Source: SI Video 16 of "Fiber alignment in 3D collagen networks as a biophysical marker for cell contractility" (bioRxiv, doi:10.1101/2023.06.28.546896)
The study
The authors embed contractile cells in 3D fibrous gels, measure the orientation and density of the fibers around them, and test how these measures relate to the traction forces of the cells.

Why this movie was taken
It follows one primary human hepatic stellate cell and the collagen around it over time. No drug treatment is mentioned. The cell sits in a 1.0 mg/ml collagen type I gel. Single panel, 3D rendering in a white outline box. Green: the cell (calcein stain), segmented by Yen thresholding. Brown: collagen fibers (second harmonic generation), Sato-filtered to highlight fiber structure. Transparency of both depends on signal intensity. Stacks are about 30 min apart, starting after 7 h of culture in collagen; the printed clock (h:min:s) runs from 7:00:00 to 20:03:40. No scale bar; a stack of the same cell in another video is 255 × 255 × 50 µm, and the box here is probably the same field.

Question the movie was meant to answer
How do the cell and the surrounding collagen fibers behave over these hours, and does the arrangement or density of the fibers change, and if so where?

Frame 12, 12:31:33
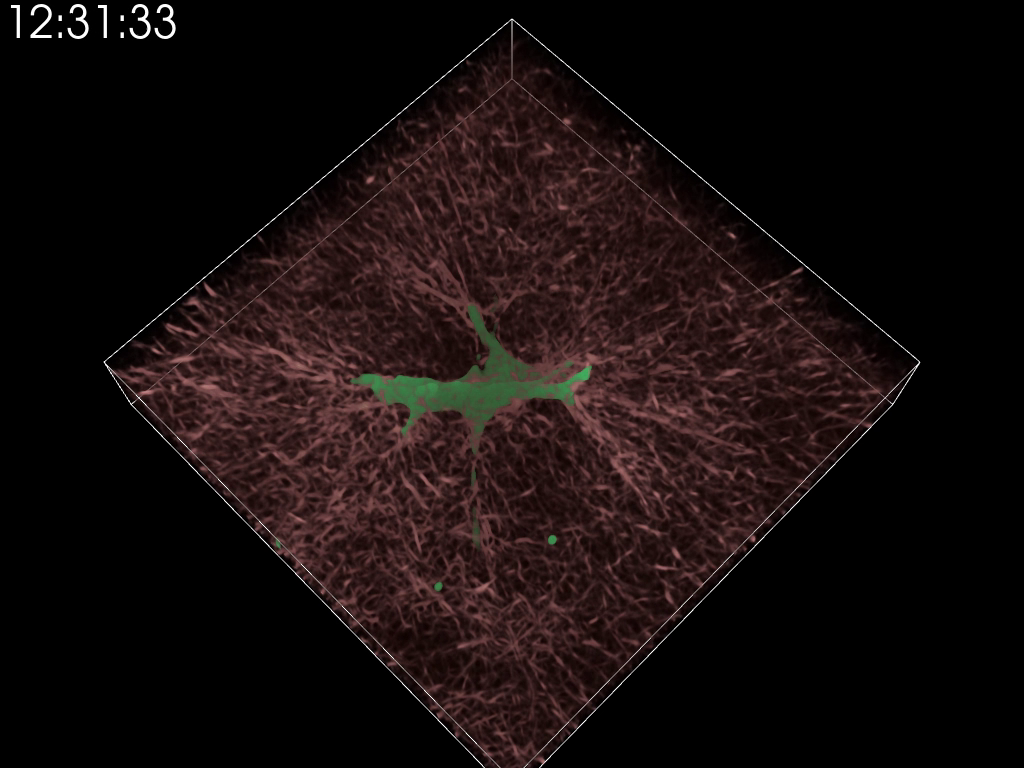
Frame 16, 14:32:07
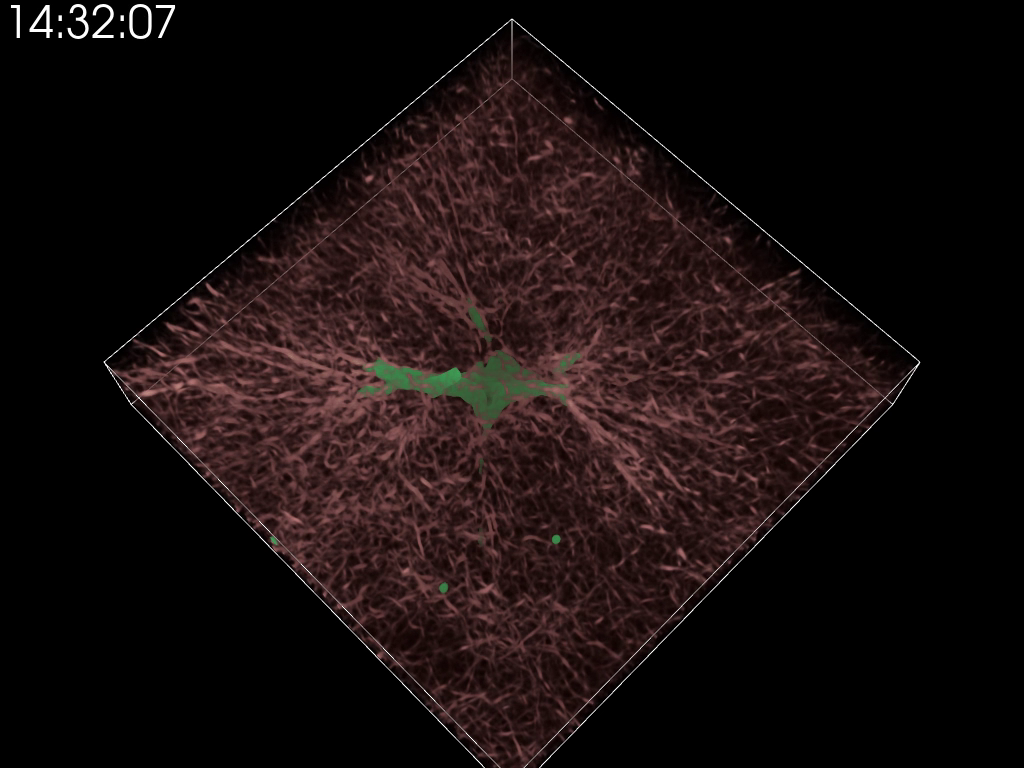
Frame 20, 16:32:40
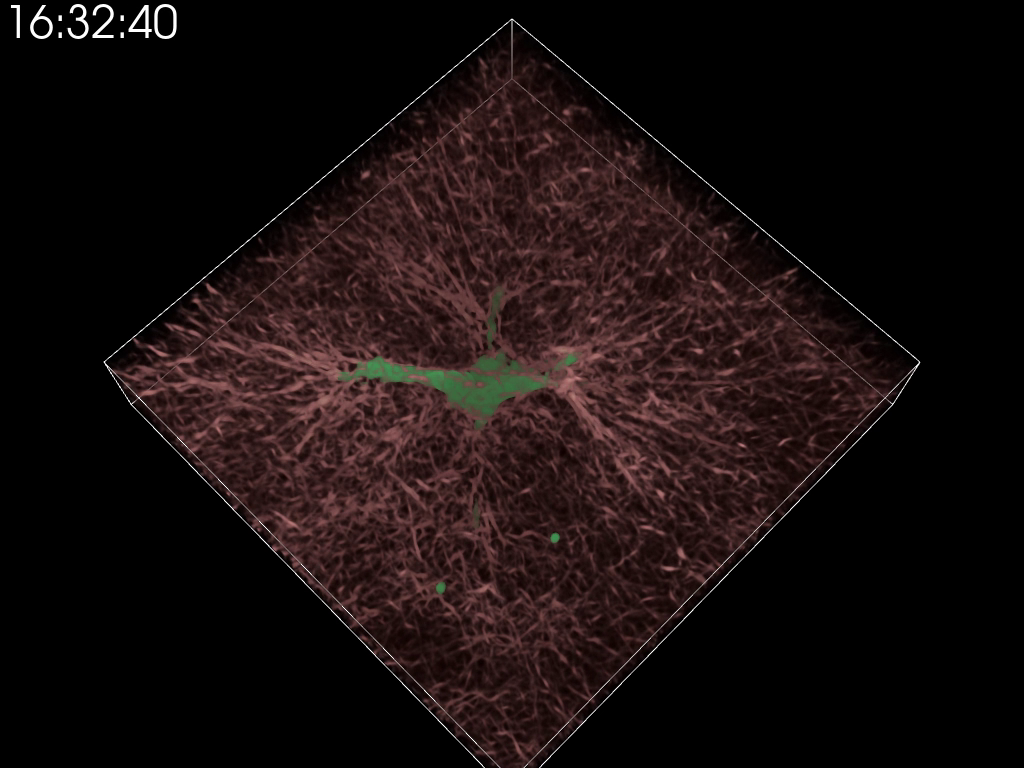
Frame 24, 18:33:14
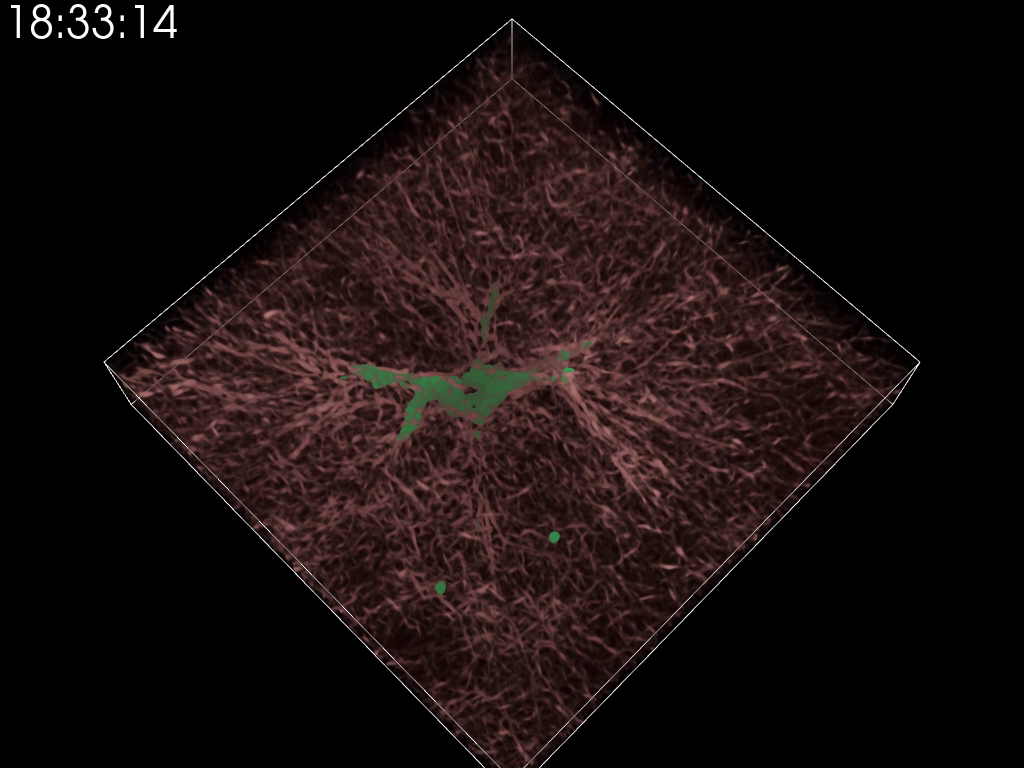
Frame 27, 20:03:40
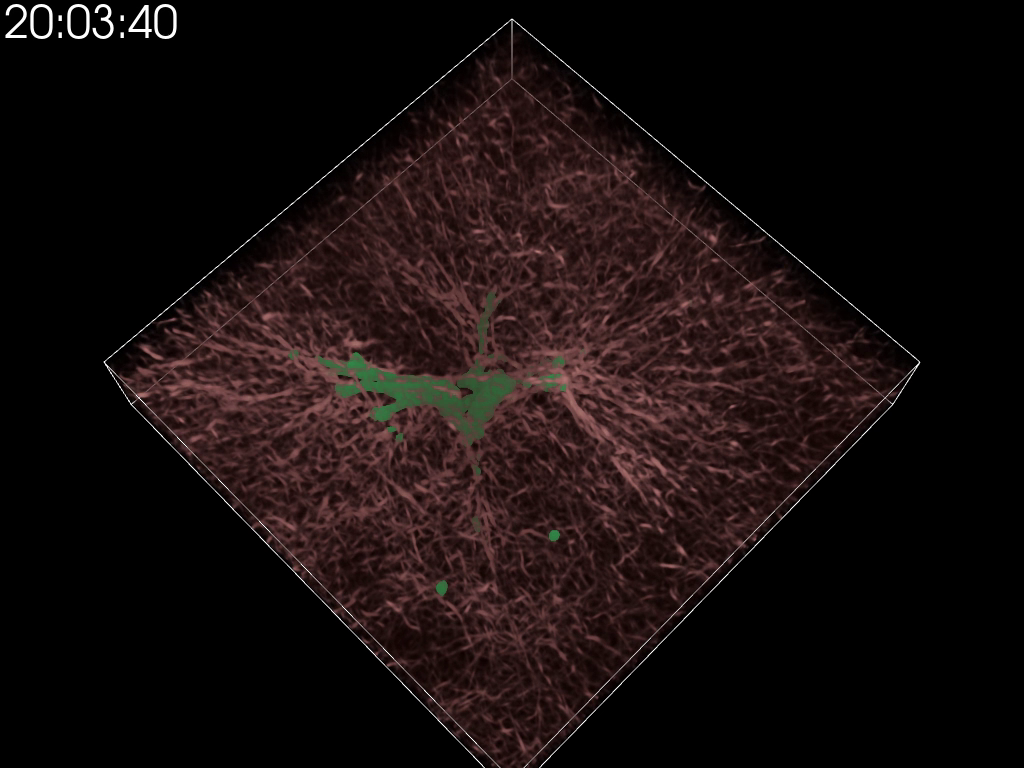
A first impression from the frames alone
When one branch lets go, the distant gel eases back but the bundle near the grip stays gathered. Seen: the upper arm leaves its strong bundle between 14:32 and 15:32. By my earlier tracking, collagen beyond this arm returns outward by about 2 µm, nearly all it had gained there, while the other sides hardly move. The bundle itself stays narrow and distinct to 20:03. Inference: one small release inside a living cell may separate a nearly elastic far field from a plastic near field after only hours of loading. If so, fiber alignment near a cell could record past rather than present traction, which matters for any force estimate based on fibers. This is one event, and the same arm grips a neighbouring track at almost the same time.

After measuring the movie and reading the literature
Collagen bundle outlasts the arm that pulled it
In one liver stellate cell, an arm moved off a collagen bundle that then lasted for hours while the gel around eased outward by 1-3 µm on two opposite sides, but the timing does not show that the arm's release caused the easing.

The tests that would decide this finding, tracking in raw stacks, an unloaded reference and a cut of one arm, could not be run. What follows rests on one cell seen in two renderings.

A hepatic stellate cell holds the collagen around it by a few long arms. The first reader proposed that when the upper arm let go, the distant gel sprang back while the bundle near the grip stayed gathered, so that one natural release separated elastic from plastic deformation.

The arm really leaves. In SI Video 18, a projection of the same cell, calcein at the tip of the old arm falls between 14:32 and 15:02 and is gone by 15:32, as a neighbouring track acquires signal; the base of the arm thins earlier. The bundle also remains. Near the grip it widens only from about 10 to 12 µm by 17:02 and dims modestly. In a second cell (SI Video 19) a strand likewise outlasts its arm: 2 of 2 departures. Straight fibers still link the first bundle to the cell, so persistence does not prove that it is unloaded.

The gel does ease outward, by 1.1-1.5 µm beyond the arm in the main movie and 1.8-2.6 µm along the bundle in the projection. 'Nearly all' is too strong: the upper sector returned about a third. Along the bundle axis the recovered fraction does rise with distance, from about 33% to 73%, which is the part that favours the first reader.

The cause is open. Against a local release, easing along the bundle began at 13:31, did not speed up at departure, and was larger far away than at the grip. The opposite side of the cell eased about as much, so 'other sides hardly move' is wrong. In favour of release, the sector straight beyond the arm stayed still until 14:32, and its largest main-movie step falls in the departure interval. A cell in force balance that loosens one arm should also unload its opposite side, so two-sidedness alone is not decisive (inference). The easing lies along image y, so a small stretch artefact is not excluded.

SI Video 19 showed more recoil near the old grip than far away, but gel below that cell shifted the same way, so I do not use it as a control.

I read the main movie as a slow fall in tension along the main contraction axis, perhaps partly through this arm, with a bundle that outlasts it. Lasting bundles after force removal are known (PMC5635002; PMC6472805), and the source paper reports that alignment relaxes by only about 30% after cytochalasin D. Only a drug-free, single-arm example is left as new.

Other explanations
(a) Arm release, elastic far field, plastic near field (first reader). For: recovered fraction rises with distance, 33% to 73%; upper sector moves at 14:32-15:32; arm base thins from 13:31, so load may fall before visible departure. Against: bundle-axis motion does not speed up at departure; absolute outward motion grows with distance, whereas a point release should be largest at the grip; no local residual step (0.05-0.18 µm against rms 0.30 µm). About 25%.
(b) Drift or stretch artefact. Rigid drift removed, two drift estimates agree in sign. A stretch along image y is possible; on the opposite side displacement levels off beyond about 60-70 µm, unlike pure magnification. About 20%.
(c) Bundle never fully unloaded: fibers still run to the cell base and new arm. For: near end moved only about 0.4 µm at departure. Compatible with all of the above; about 50% as a contribution to persistence.
(d) Persistence made by filtering or transparency: rejected, the bundle is in the projection movie.

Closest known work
Nearest: PMC5635002 (opened, passages): collagen bundles made by cell traction remain after cytochalasin D, nearly all after long maturation. Same persistence; there between cell pairs and by drug. PMC6472805 (opened, passages): plastic and elastic displacement around single cells with a recoverability index within hours; release by lysis of the whole cell. PMC6946139 (opened, passages): matrix displacement follows extension and retraction of single endothelial protrusions. PMC8956187 (opened, passages): single cells align collagen that guides them. PMC2691583 seen in search only. Left as new: only a drug-free, one-arm example (2 cells for persistence, 1 for graded recovery). Searches: checks.

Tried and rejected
Fixed-reference tracking in the main movie: decorrelates and is biased by static outlines, so steps were chained. Debris specks: they move with near-cell gel, sanity check only. Affine subtraction: may also remove real long-range recoil, so its null result is weak. SI Video 19 as a positive case of local release: the strand moved out 0.8 µm by one frame after departure (0.3 µm far) and 3.0 µm by frame 16 (0.7 µm far), but the gel below moved the same way (0.6 µm at one frame, 1.5 at two), the strand returned to 0.2 µm by frame 21, a neighbouring cell shrinks and the gel tears. So it is a hint, not a control. Strand width there, about 3 µm, is near display resolution. A check failed on a missing module.

